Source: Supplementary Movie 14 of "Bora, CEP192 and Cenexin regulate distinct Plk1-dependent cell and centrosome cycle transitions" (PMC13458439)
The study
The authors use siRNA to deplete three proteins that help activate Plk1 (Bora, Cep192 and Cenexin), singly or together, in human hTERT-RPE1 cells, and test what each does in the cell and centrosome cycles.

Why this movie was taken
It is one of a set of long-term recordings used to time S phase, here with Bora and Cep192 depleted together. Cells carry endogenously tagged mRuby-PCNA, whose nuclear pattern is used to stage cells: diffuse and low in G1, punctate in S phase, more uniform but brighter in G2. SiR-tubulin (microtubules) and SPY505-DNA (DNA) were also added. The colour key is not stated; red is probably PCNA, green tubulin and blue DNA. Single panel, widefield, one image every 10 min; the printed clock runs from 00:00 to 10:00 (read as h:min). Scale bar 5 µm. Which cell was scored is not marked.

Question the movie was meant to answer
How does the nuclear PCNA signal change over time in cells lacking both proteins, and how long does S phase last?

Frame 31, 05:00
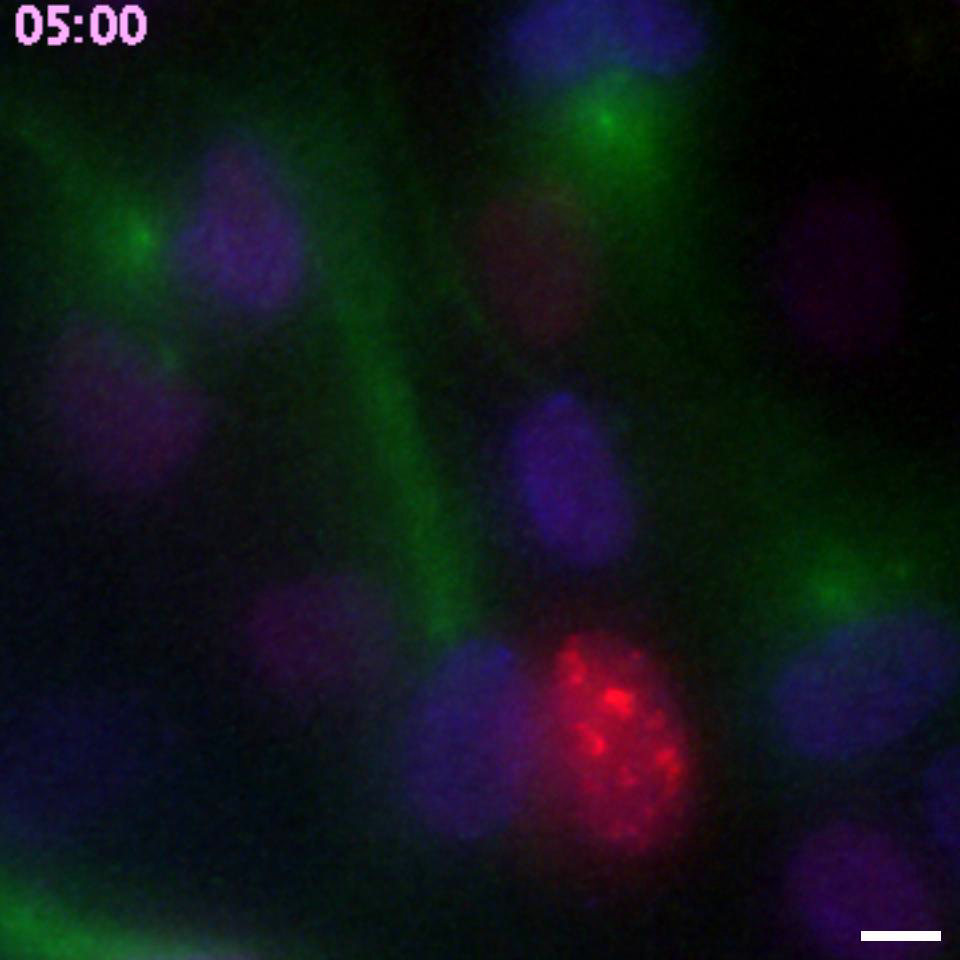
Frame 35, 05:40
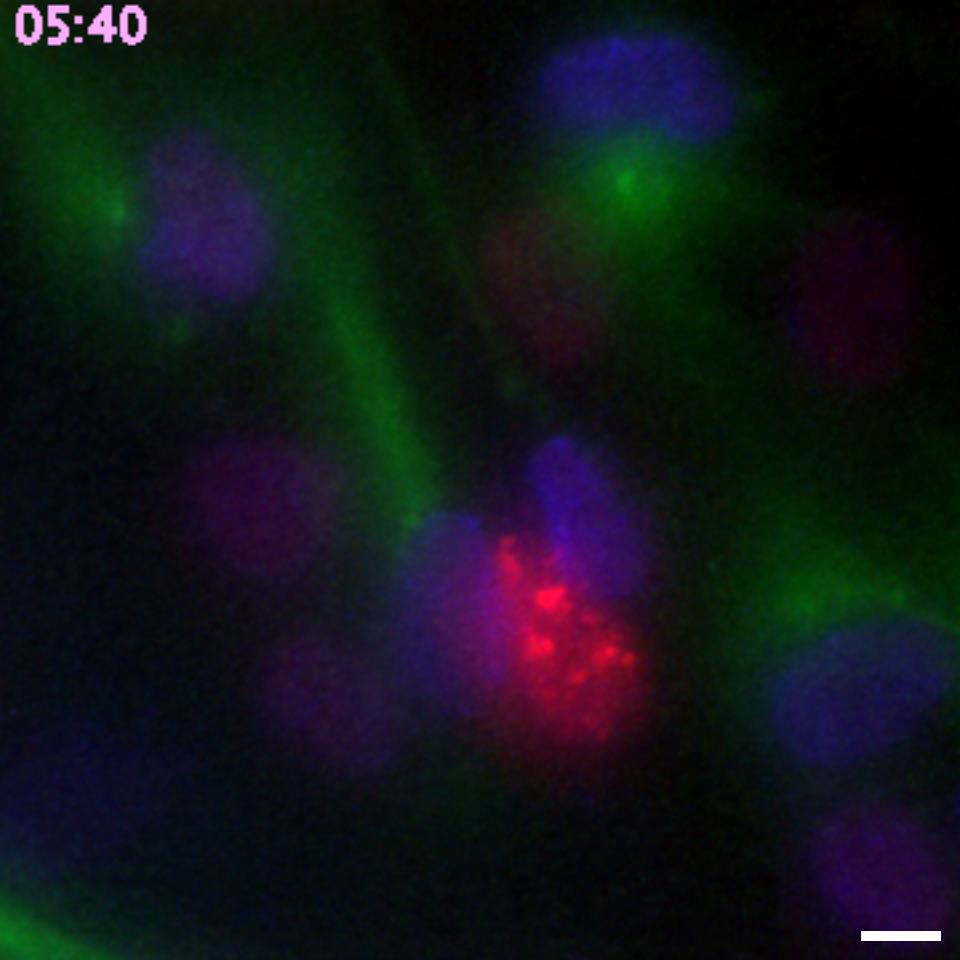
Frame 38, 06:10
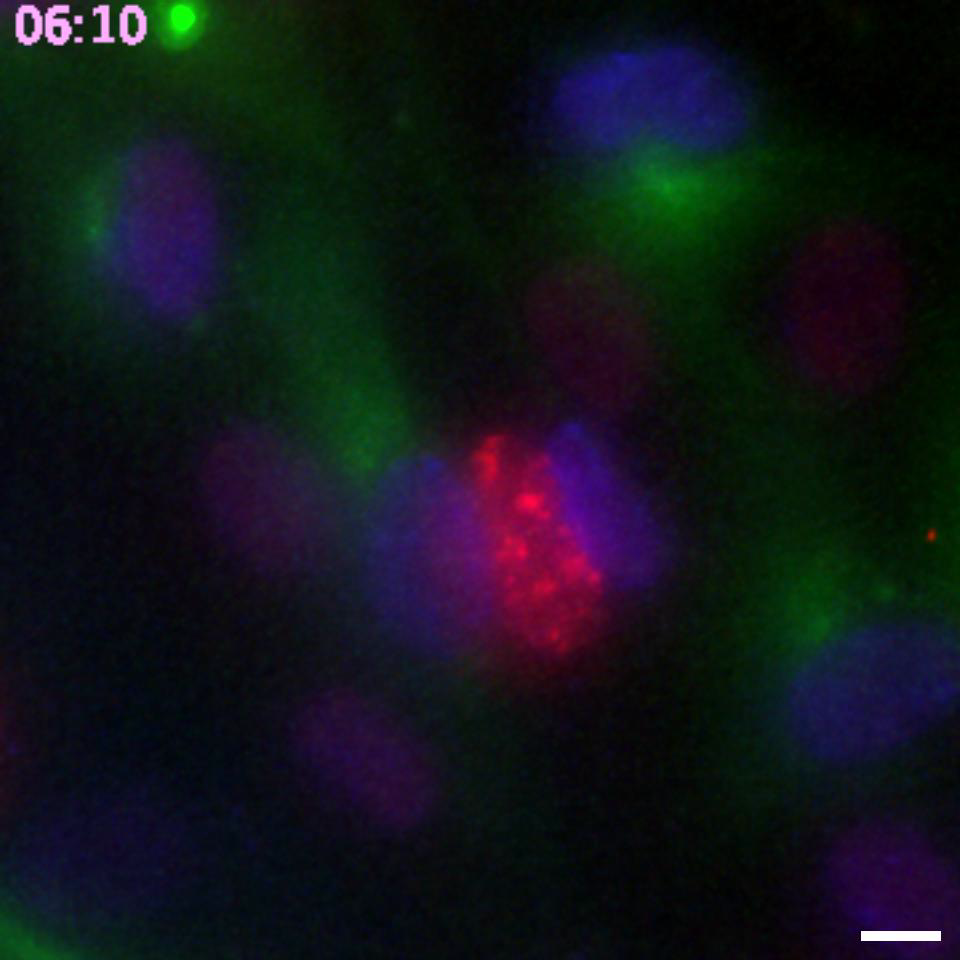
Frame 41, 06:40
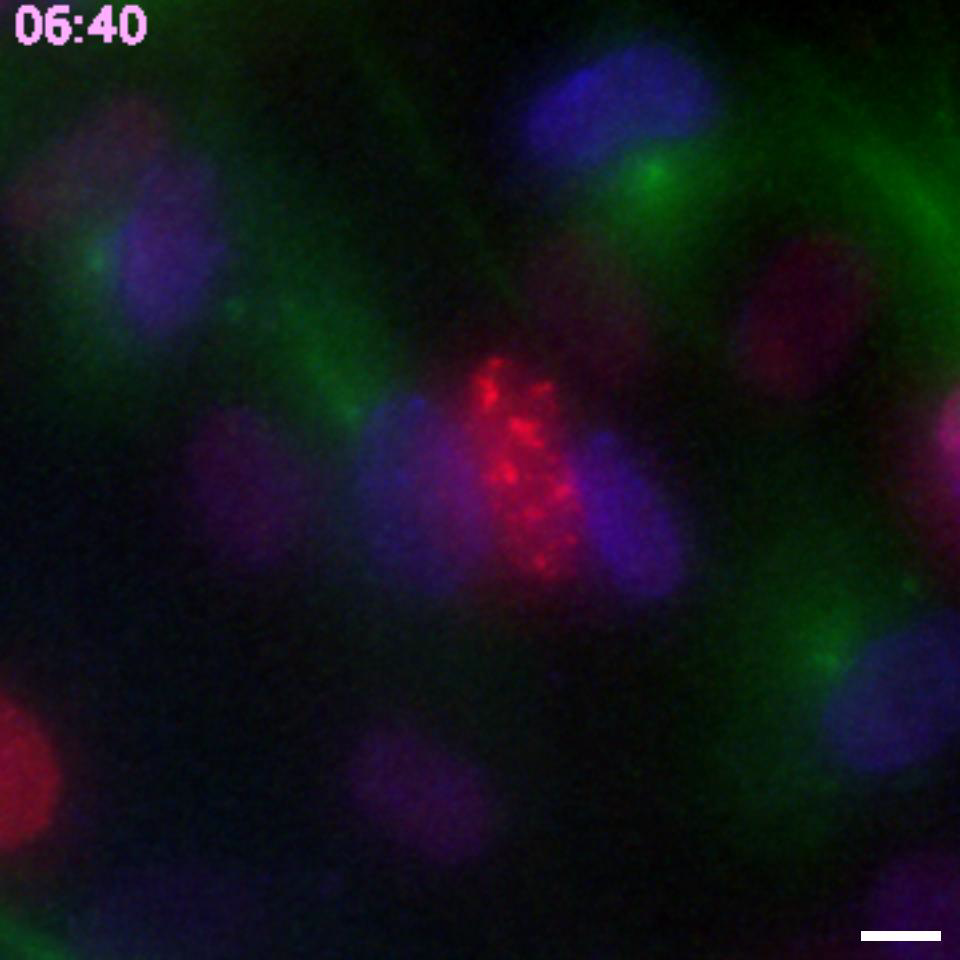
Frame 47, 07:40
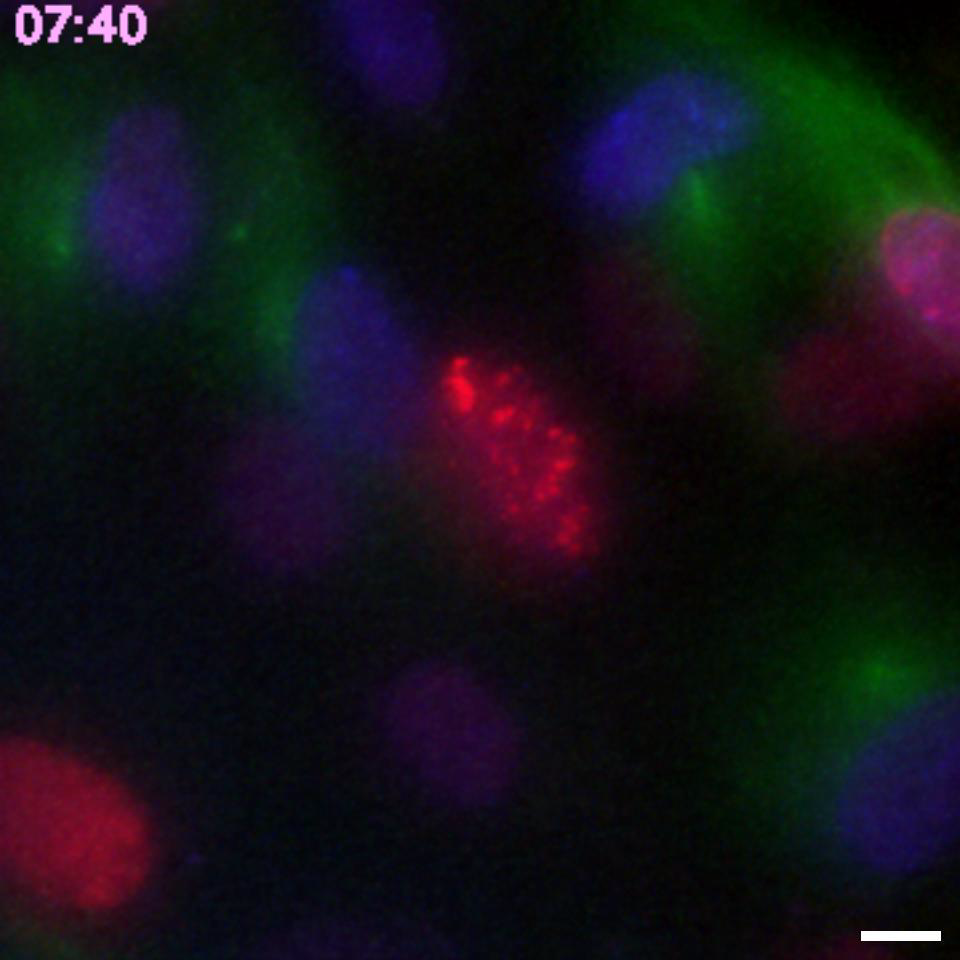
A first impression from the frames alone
One nuclear-tip domain stays PCNA-positive for about five hours and is the last to clear. Frames: from about 04:30 a strong PCNA cluster sits at the upper end of this nucleus. It keeps that place while the nucleus turns, tilts and migrates, and it stays bright while the interior block shrinks. When most foci vanish after 09:10 it is the last site, down to a tiny focus at 09:40. Established: an individual replication focus usually lasts far less than five hours, and labelled sites normally hand over to neighbouring chromatin. Inference: the tip may be a large heterochromatin territory copied by sequential firing of neighbouring origins. It could instead hold slow or stalled forks, or PCNA retained for repair. If it is the same domain throughout, slow replication after depletion may be concentrated in a few hard-to-copy regions rather than spread over the genome. Nuclear tilt and widefield blur mean the identity of the domain over time is not proven.

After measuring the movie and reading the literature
Long-lived late replication patch also seen in control
A bright patch of DNA-copying machinery stays at one end of a depleted nucleus for about five hours and its outer edge finishes last, but the one untreated cell filmed keeps an edge patch for a similar share of its shorter S phase, so this is most likely ordinary late copying of a large region.

Tests that cannot be run come first. Single 2D recordings cannot show that the tip is one domain throughout, that it keeps synthesising DNA, what chromatin it is, or whether forks stall. The comparison with control rests on one cell each.

Late in S phase, PCNA gathers in a few large patches. In 1 of 1 followed nucleus lacking Bora and Cep192, a tip patch traces back without a gap from 09:30 to 04:20, 5.2 h, reaches 2.84 times the nuclear median at 09:30, is the last focus at 09:40 and is near background by 09:50. From 07:20 it is two neighbours about 1.7 um apart; the inner block shrinks by 09:20 and the outer spot finishes. Earlier the two cannot be separated, so five hours belongs to the tip region, not to a proven single domain. Interior patches are as bright or brighter until about 06:30.

In 1 of 1 siControl cell (Movie 7) an edge patch lasts from 01:30 to about 04:10, becomes two blobs, and is brightest or joint brightest in most late frames. That is about 62% of the filmed S phase, against about 55-57% in the depleted cell. The reader's own refutation condition is met as far as one control can meet it.

Some measurements weaken this. Control foci are already present in frame 1, so its share may be lower. The control patch is not the last site. Rough traces in three other depletion movies gave at most 3.5 h, 2.8 h and 1.5 h (Movies 11, 15, 18). The second is cut by a bright frame and the third by clipping. They neither show a constant share nor repeat a five-hour patch. In crowded nuclei such tracing is not site-specific.

The best reading, about 78%, is ordinary late copying of a large peripheral block handed to its neighbour, lengthened by the reported delay. The handover and clearance are seen; chromatin identity and cause are inferred or untested. Selective slowing (8%) and stalling or repair (5%) lack positive evidence.

The paper reports the delay and fewer foci. Figs 3B and 3D show edge patches and last foci, including in control; Fig. 5A shows several large late foci after Aurora-A depletion. Fig. S3 was unavailable. The nearest paper opened, PMC3447815, already describes S phase ending with a last focus and local replacement of foci; neighbour spreading and late heterochromatin clusters are also known. What is left as new is one long-lived patch in one cell.

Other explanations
1) Depletion slows a few hard-to-copy regions selectively: about 8%. For: 5.2 h in absolute time. Against: share no larger than in the one control, and 0 of 3 other traced depletion movies give 5 h, though two of those traces are technically cut short. 2) Stalled forks or PCNA kept for repair: about 5%. For: late brightening. Against: shape change, block-to-spot handover and clearance within about 20 min (09:30-09:50); no damage or synthesis marker, so untested. 3) Several unrelated foci projected onto the tip by nuclear tilt: about 8%. For: merged traces, 2D projection, 10-min interval. Against: the inner block keeps a recognisable shape and place through consecutive frames. 4) Clipping or frame artefact: below 1%; the patch exists in unclipped frames and moves with the nucleus.

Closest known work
Nearest: PMC3447815 (opened), live PCNA in HeLa: late S averages 244 of about 430 min and ends when the last focus resolves; foci do not move but resolve while new ones arise nearby. Same: few late foci, local replacement, one last focus. Different: HeLa, confocal, no depletion of Plk1 activators. Others opened: PMC5464964, RPE-1 mRuby-PCNA foci get larger and brighter to the end of S; PMC2851568, a focus is engaged 1-2 h and synthesis passes to neighbours; PMC4829661, domino model with late clusters in heterochromatin; PMC9187705, multi-megabase HSat2/HSat3 blocks replicate late (candidate identity only); PMC10442229, inactive X replicates uniformly in late S in mouse cells. Left as new: only a 5.2 h patch in a single depleted cell.

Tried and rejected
A check: control mask merged neighbouring nuclei, ratios after frame 13 discarded and redone in a check. A check returned nothing. A check: the main-movie trace failed its positive case because the margin cut off the tip (it gave 0.8-1.3 h); replaced by a check. In a check Movie 18 values are spoiled by clipping and Movie 15's trace stops at bright-background frame 42. Focus counts depend on thresholds and were not used. Control patch positions in a check were placed by eye.

